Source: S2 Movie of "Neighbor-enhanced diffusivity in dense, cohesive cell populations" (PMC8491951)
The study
The authors film MDA-MB-231 human breast cancer cells crawling on a flat culture dish and track their paths in several situations: single cells, pairs, groups of four and a confluent layer. They compare cell motility across these situations and with a computer model.

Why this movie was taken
It shows the freely crawling condition, meaning sparsely plated cells with little or no cell-cell interaction. No drug treatment or fluorescent marker is described; the images are greyscale transmitted light (the paper mentions phase contrast), taken with a 4X objective at about 37.5 °C and 5% CO2. Five square panels sit side by side; they appear to be separate fields, but the caption does not explain them, and more than one cell can be seen in a panel. Images were acquired every 2 min; the printed clock runs from 0 to 1096 min over 138 frames, so about 8 min per movie frame. Scale bar 100 µm.

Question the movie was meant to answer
How do individual cells move, in path, speed and direction, when they crawl with little contact with other cells?

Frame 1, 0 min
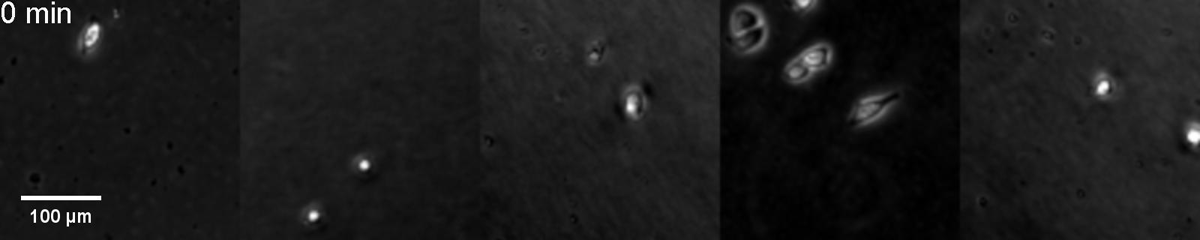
MDA-MB-231 cells are mesenchymal-like breast cancer cells, known from other work to have little E-cadherin, so they hold neighbours weakly and tend to crawl as individuals. On a flat dish such a cell normally advances by Rac- and Arp2/3-driven actin polymerization at its front. Integrin adhesions grip the surface, and myosin II contraction pulls the rear free. With no imposed gradient described, direction should come mainly from the cell's own polarity: while one front dominates the path stays fairly straight, and when it collapses or a rival forms the cell turns. Sparse plating lets the experiment probe this intrinsic speed and persistence, with few collisions to redirect it.

At the start the cells are in mixed states of spreading. In the second and fifth fields they are compact and strongly refractile, so they are thick and rounded, probably still attaching after plating, although mitotic or dying cells can look similar. The cells in the first and third fields are somewhat elongated. In the fourth field one cell is already a tapered spindle, suggesting a polarity axis, though its front cannot yet be told from its rear. Nearby, two bodies touch, either neighbours or recent daughters, so contact is not wholly absent. A single frame cannot show which cells are migrating.

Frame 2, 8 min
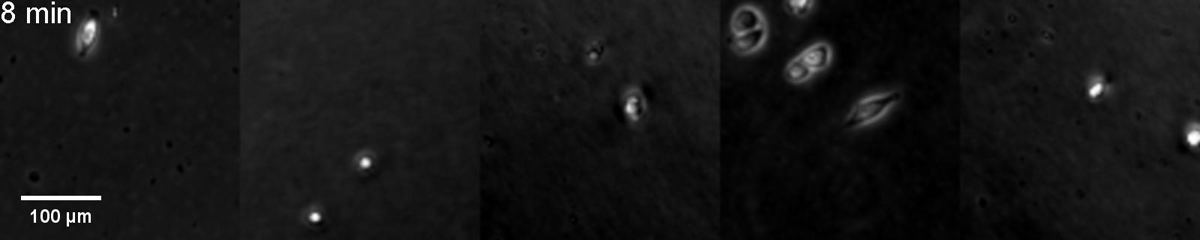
The cells are mostly reshaping in place, and only one body shift stands out. In the fifth field the compact cell away from the edge has become oblong and moved about 10 µm, less than a cell length. The cell at that field's edge barely moves, so stage drift is an unlikely cause. This probably marks an early break in symmetry, with protrusion on one side and myosin II contraction drawing the body after it, but no lamellipodium is resolved and a weakly attached cell could simply have rolled or tilted.

The cell in the first field looks slightly longer, with only a small shift. The third-field cell's thick, refractile region dims and becomes uneven while the cell stays almost in place. It may be starting to flatten, although that field's background darkens too. The fourth-field spindle keeps its long axis without clear net advance, showing that elongation alone is not migration. The second field's round cells hardly change. One 8 min step cannot establish persistence.

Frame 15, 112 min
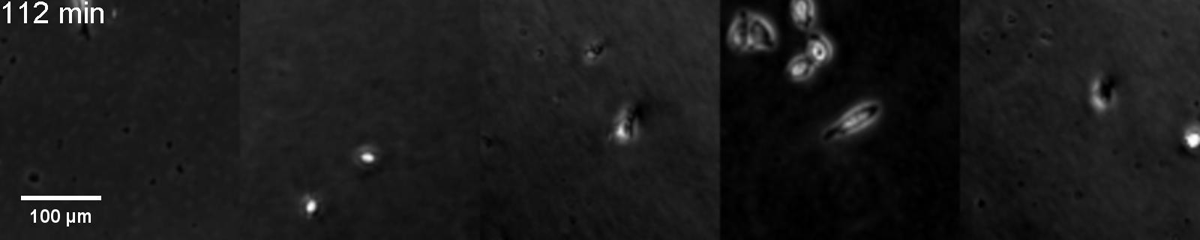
Persistent crawling has now begun in some cells, and the fourth-field spindle shows its mechanics best. It holds nearly still until about 64 min, then its upper-right end pulls in about 15 µm within 16 min while the opposite tip extends. The whole cell shifts roughly 25 µm along its axis, identifying the lower-left tip as the front. Actin-driven protrusion and myosin-driven rear release are the probable causes. The third-field cell lengthens and advances similarly. The first-field cell stretches until 32 min, then withdraws its lower process and backs almost out of view by 48 min. A faint rim stays at that edge until a dark-tipped process returns there by about 96 min, so this is probably the same cell reversing.

The second field's round cells wander back and forth with little net gain, suggesting weak adhesion. The fifth-field cell loses its compact brightness, probably spreading, but barely progresses, so its early shift was not the start of a sustained run.

The fourth field is not contact-free: the touching pair rounds apart yet stays joined, one member then reaches toward a neighbour, and the split disc opens into two cells, possibly daughters.

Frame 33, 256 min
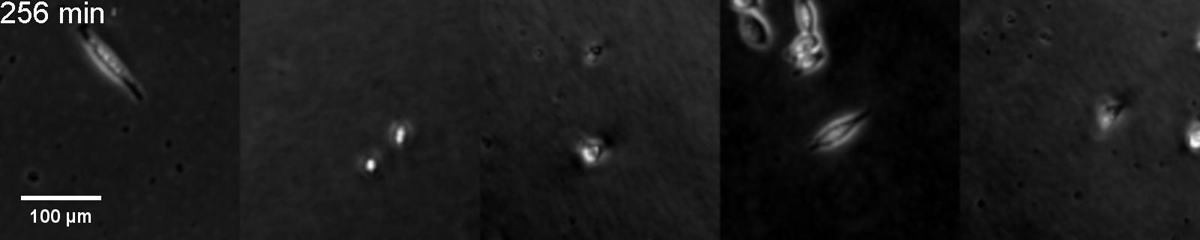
Cells that have polarised now show how a path can stop or reverse without any collision. The first-field cell enters view leading with a dark tip, shortens as its rear follows at 168 min, advances until about 184 min and stalls. By 208 min its former rear extends about 20 µm, and by 216 min the body has been drawn back a similar distance. A lower-right process regrows by 232 min, and at 256 min the cell is stretched toward both ends to roughly 120 µm, so two fronts are probably competing, with myosin II contraction pulling the body toward the better-anchored one.

The third-field cell keeps one direction, moving about 55 µm; it stretches by 208 min and shortens as its body jumps forward by 216 min, while a nearby stationary object argues against drift. The fourth-field spindle shortens and steps forward by 136 min, then creeps.

The second field's cells now make net progress, roughly 50 and 90 µm the same way, while staying compact, so a cell need not spread visibly to travel. Their unequal speeds argue against drift alone, though a shared cue cannot be excluded. The fifth-field cell still advances little. The fourth field's pair is now joined by a neighbour into a touching chain of three.

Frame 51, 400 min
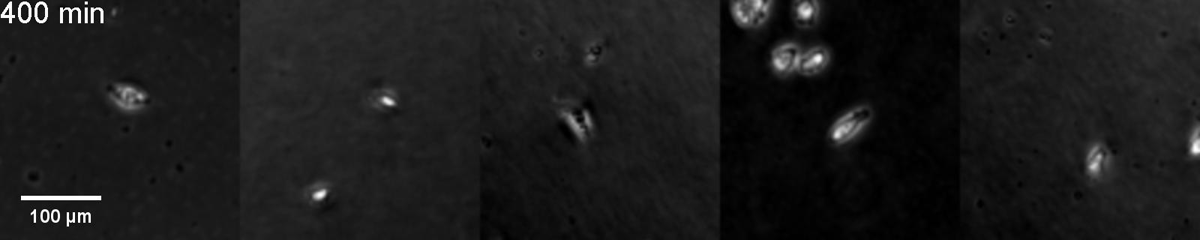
Front choice is proving reversible in some cells and only gradually redirected in others. The fourth-field spindle shortens by 328 min as its upper-right rear pulls in, regrows a process on that side by 376 min, then withdraws its lower-left end, about 25 µm back by 400 min. Its former rear now leads, probably because adhesions at the old front failed under myosin II tension. The first-field cell's tug-of-war goes to its lower-right end, but it stretches back by 328 min before advancing again, so much of its travel cancels.

The fifth-field cell, so far nearly stationary, finally makes a run of about 55 µm. Its body moves away from a long dark process that is gone by 400 min, identifying that process as a retracting tail. The third-field cell turns by roughly 90°, from down-left to up-left, and creeps on about 40 µm beside its stationary neighbour, so its front has been redirected without any visible contact.

The second field's cells now separate, from about 50 to 140 µm, weakening the shared-cue idea; no contact is visible, though fine protrusions could be unresolved. Contact in the fourth field is looser than it looked: the third cell of the chain detaches by about 304 min, and the remaining pair shuffles around itself, seems to part briefly around 344–360 min and touches again by 400 min. Such contact is probably weak, though it still keeps the pair together.

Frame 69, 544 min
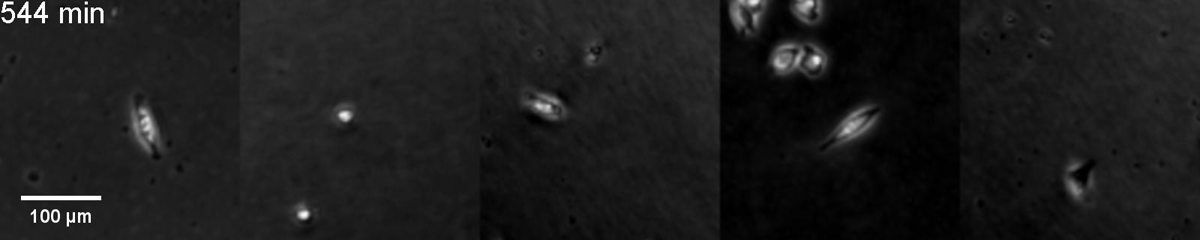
The first-field cell shows how rival fronts can become a turn without contact. It stretches from about 50 to nearly 100 µm by 448 min, then its lower-right end pulls in about 40 µm by 472 min. That end nevertheless regrows, the upper-left end withdraws by 496 min, and the renewed front swings the long axis about 40° downward as the body follows. Lost adhesion under myosin II tension, then local actin regrowth, would explain this.

The fourth-field spindle's reversal does not become a run. It draws out thin processes at both ends while its body shifts about 20 µm back and forth and ends within about 5 µm of where it began, probably because the opposing pulls are balanced.

The third-field cell advances about 40 µm up and left, shortening between 504 and 520 min as its trailing process retracts. The second field's cells first drift the same way, but the lower one backs up at the end while its neighbour stays put, further weakening the shared-cue idea. The fifth-field cell slows, and the touching pair stays together.

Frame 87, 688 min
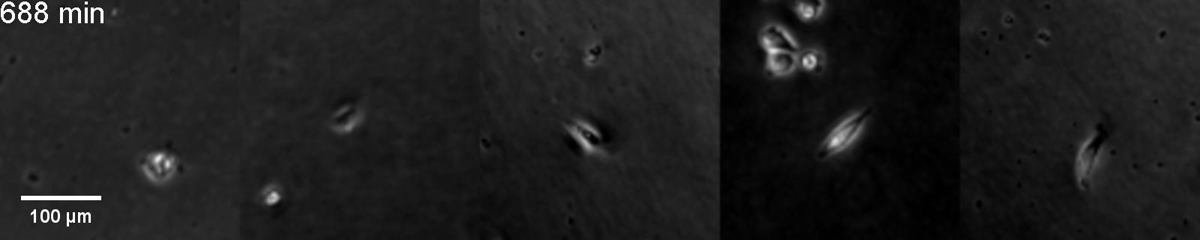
The first-field cell shows polarity being lost as well as redirected. Its downward run continues for about 70 µm as its trailing end shortens, until 616 min. It then re-extends and is pulled back about 25 µm, lunges forward again while collapsing from roughly 80 to 45 µm long by 664 min, and ends rounded and backing up. Probably both ends lost adhesion under myosin II tension; early mitotic rounding is possible, but its outline is not strongly refractile.

The third-field cell now reverses without contact. Until about 616 min it stretches and shortens almost in place, repeatedly sending a process back down and right; then that former rear leads and the cell runs about 65 µm down and right by 688 min, undoing most of its earlier travel. The fourth-field spindle still oscillates 20–25 µm along its axis. The second field's upper cell flattens almost in place, so better spreading does not itself start migration; its neighbour flattens, travels about 40 µm, then rounds up. The fifth-field cell compacts, then extends a dark process with its body edging after it.

Near the spindle, another cell joins the touching pair by about 590 min. The pair's right-hand member rounds up, leaving so thin a gap by 680 min that separation is uncertain.

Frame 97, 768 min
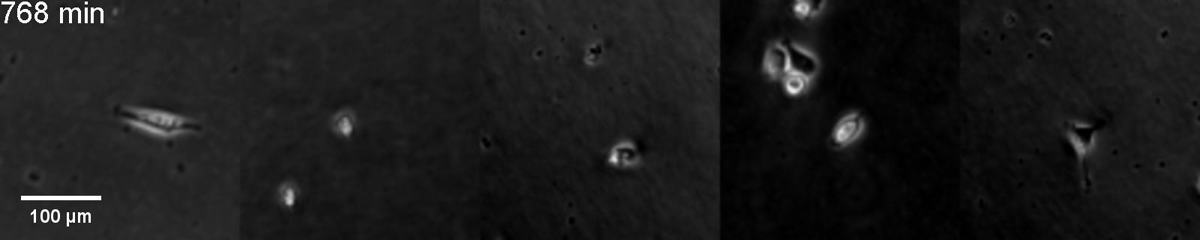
The first-field cell turns its polarity loss into a near-reversal, then sets up a new axis. Still compact, it travels about 60 µm back up the field by 744 min, so a long spindle is not needed for a fast run. It then stretches both ways to about 110 µm by 768 min, across its recent path, probably as two new actin-rich ends anchor. No daughters appear, weakening the mitosis idea.

The third-field cell covers about 50 µm further along its new down-and-right heading despite shortening by 712 min, suggesting polarity outlasts elongation there. The fourth-field spindle instead withdraws both tips and is a compact oval by 752 min with almost no net travel, consistent with balanced pulls releasing in turn. The fifth-field cell broadens at its upper end into two corners while narrowing below; its body edges upward, so the lower process is probably a tail.

In the cluster, the rounded right-hand cell does not leave: it is against its neighbours by 704 min and flattens along them, while one neighbour rounds up briefly at 768 min but stays in contact. The second field's cells move little.

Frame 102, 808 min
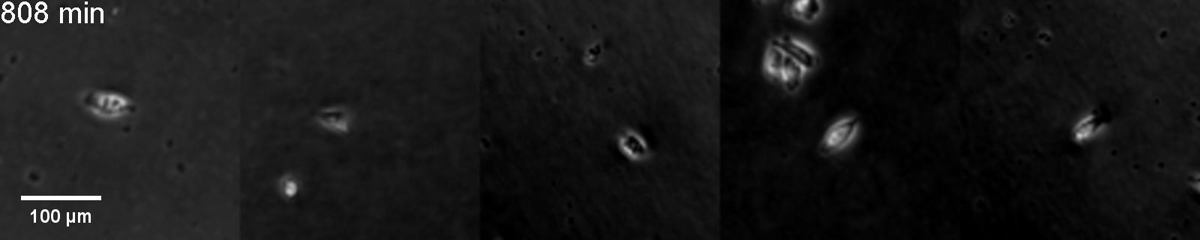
The first-field cell breaks its two-ended stretch by letting go on the right. It then travels about 60 µm to the upper left in 40 min while background specks stay put. Its left tip gains about 50 µm, roughly 1.2 µm/min, with only a pause around 792 min, whereas the opposite end pulls in by jerks of about 30 µm: the cell shortens markedly by 784 min, briefly re-extends, then contracts again by 800 min. Fairly sustained actin-driven protrusion with stick-slip release of rear adhesions probably explains this.

The fifth-field cell supports the tail reading. Its lower process, about 50 µm long, stays anchored until 792 min and is gone by 800 min. The upper-left corner collapses too, leaving an oblong cell pointing to the upper right. The body barely advances, so rear release alone does not produce a run.

The third-field cell slows to about 15 µm and bends upward. The spindle re-elongates and shifts about 10 µm, still within its oscillation. The second field's upper cell flattens and edges left, and the touching cluster reshapes without dispersing.

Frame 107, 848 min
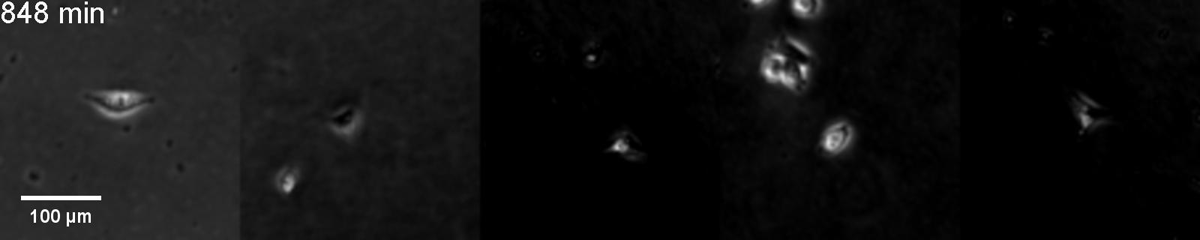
The fifth-field cell shows why releasing its tail gave no lasting run: it keeps building new fronts. The body moves up and right about 20 µm by 824 min while the cell becomes compact, but a corner then regrows at the upper left and draws the body partly back by 840 min. A narrow process also appears below, leaving a three-cornered cell. Rival actin-rich corners probably divide the myosin II pull; that field's darker background at 848 min makes the thin tips less certain.

The first-field cell ends its leftward run without contact. Its right end regrows about 25 µm, while the left end holds until 824 min, slips in about 15 µm by 832 min and then re-extends. It finishes about 90 µm long with little net travel, as expected if opposing ends regain grip.

The second field's upper cell swings its long axis toward upright and shifts about 10 µm. The third-field cell broadens from oval to triangular and moves little. The spindle and cluster stay in place.

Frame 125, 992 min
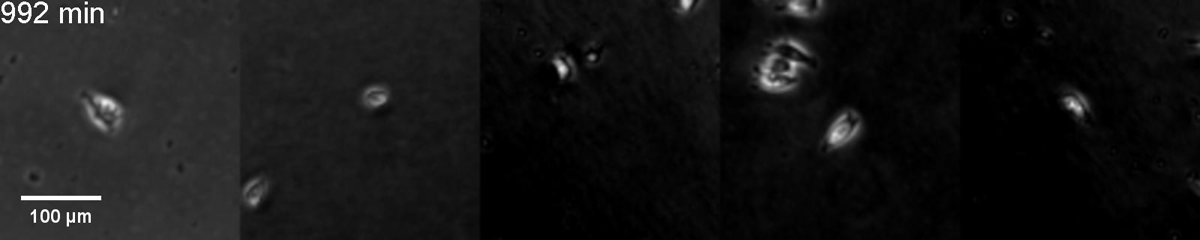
The third-field cell makes the longest sustained run of this interval, about 125 µm, curving from leftward to upward after its near-stall. It covers about 27–31 µm per 24 min from 872 to 944 min, then slows to about 15–23 µm, while a neighbouring object stays put. The curve comes with its long axis turning upright by 920 min, suggesting that a dominant front was steered gradually rather than replaced.

The first-field cell loses its left grip after 872 min: that end pulls in about 40 µm over 24 min while the body slides evenly about 28 µm right, so this release is a drag rather than a snap. It then loses the right end and returns, re-stretches and compacts again with little net gain, so rival anchors keep cancelling its travel. The fifth-field cell swings between rival corners until about 940 min, then lengthens along one axis and moves about 35 µm up and left, as expected once one front wins.

The second field's upper cell changes from flattened to compact by 944 min and then runs away from its neighbour, which leaves the opposite way. The spindle extends to about 80 µm at 896 min and recoils by 920 min, still oscillating. In the cluster, the lower-right cell rounds, then tucks against its neighbour instead of escaping.

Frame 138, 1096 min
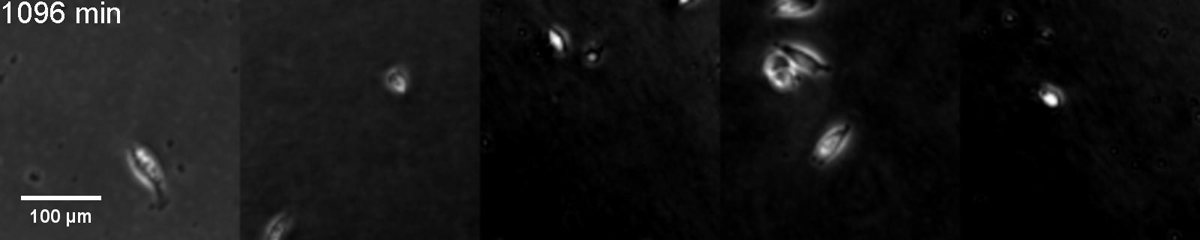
The first-field cell finally turns its repeated tug-of-war into net travel, about 95 µm down and right. Until 1064 min the body advances with changing shape; by 1080 min the cell is about 110 µm long, then its upper-left end pulls in and the body jumps roughly 30 µm by 1096 min. Probably one front kept its grip while myosin II tension broke the rear adhesions. The third-field cell repeats this cycle, stretching by 1064 min and compacting about 35 µm further up, beside a stationary object. A newcomer to that field advances from the far corner until about 1048 min, stretches back toward its origin by 1064 min and has almost left by 1096 min, turning round about 115 µm from the resident cell and so without visible contact.

The fifth-field cell shifts about 30 µm to the upper left and ends small and strongly refractile; weak attachment is likely and early mitotic rounding possible, though the field's darker background could hide thin processes. The second field's compact cells drift apart from each other, about 30 and 50 µm. The spindle shortens to an oval and re-extends, shifting about 20 µm. In the cluster, the upper-right cell draws in by 1040 min and stretches out again, still touching its neighbours.

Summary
Each MDA-MB-231 cell seems to move by a contest between its ends. One end extends and grips, probably by actin growth and integrin adhesion, while myosin II tension frees the other. Cells began compact or tapered (0 min), and the fourth-field spindle first showed this stretch-and-release step before 112 min. The first-field cell stalled stretched both ways (256 min), ran down the field, lost its elongation (688 min), nearly reversed (by 808 min), then ran back down by 1096 min. The third-field cell travelled down-left, turned about 90° after 256 min, reversed down-right after 616 min, then made a long up-left run (848–992 min). The spindle moved about 50 µm by 256 min, then oscillated with only about 15 µm net gain. The second field's compact cells wandered, approached, then separated. The fifth-field cell kept making rival corners (848 min) until one axis won (by 992 min).

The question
Cells alternate runs with stalls, turns and reversals, and differ greatly from each other. During runs, the first- and third-field cells reach about 1 µm/min or slightly more (688–744 and 872–944 min). Over 256–1096 min the first-field cell's net displacement is only about 145 µm, or 0.17 µm/min, because reversals cancel travel. Measured in 24 min steps, the six most trackable cells end only 8–30% of their path length from where tracking began. Their headings show no consistent correlation, even for the second field's two neighbours over the whole movie, although those two briefly travelled together (112–256 min). Reversals and turns without visible contact therefore suggest that cells set their own direction.

The movie answers this partly. It shows path character clearly, but six cells, some partly leaving view, cannot give a speed distribution or persistence time. The fourth-field cluster is not contact-free. Molecular causes are inferred.

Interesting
1. The spindle stays near one axis for 18 h, even when it shortens to an oval, yet barely travels after 256 min. It may have two balanced fronts. The behaviour is clear but the cause is a guess. Traction-force microscopy with a paxillin marker, or laser-cutting one end, would test it: the cell should run toward the intact end.

2. Compact cells can travel as far as spread ones: the second field's upper cell stays nearly in place while flattened (592–848 min), then covers about 60 µm once compact (944–1096 min), and its neighbour's total path rivals the third-field cell's. This could be a weakly adhesive, more amoeboid mode; in collagen gels, treatment that lowers adhesion makes more of these cells amoeboid and motile [PMC6853323]. I am moderately sure the movement is active, since the two cells often go opposite ways, but rolling is possible. Adhesion imaging, more fibronectin, or ROCK inhibition would test it.

3. The fourth-field cluster persists but trades members: one cell detaches by about 304 min, the pair seems to part briefly around 344–360 min, another cell joins by about 590 min, and three cells still touch at the end. Since this line is reported to lack classical cadherins [PMC2656544], weak residual adhesion, incomplete daughter separation or mere crowding could hold it. Contact is fairly certain, adhesion is not. Cadherin-11 knockdown, midbody staining and comparison with chance encounters would separate these.

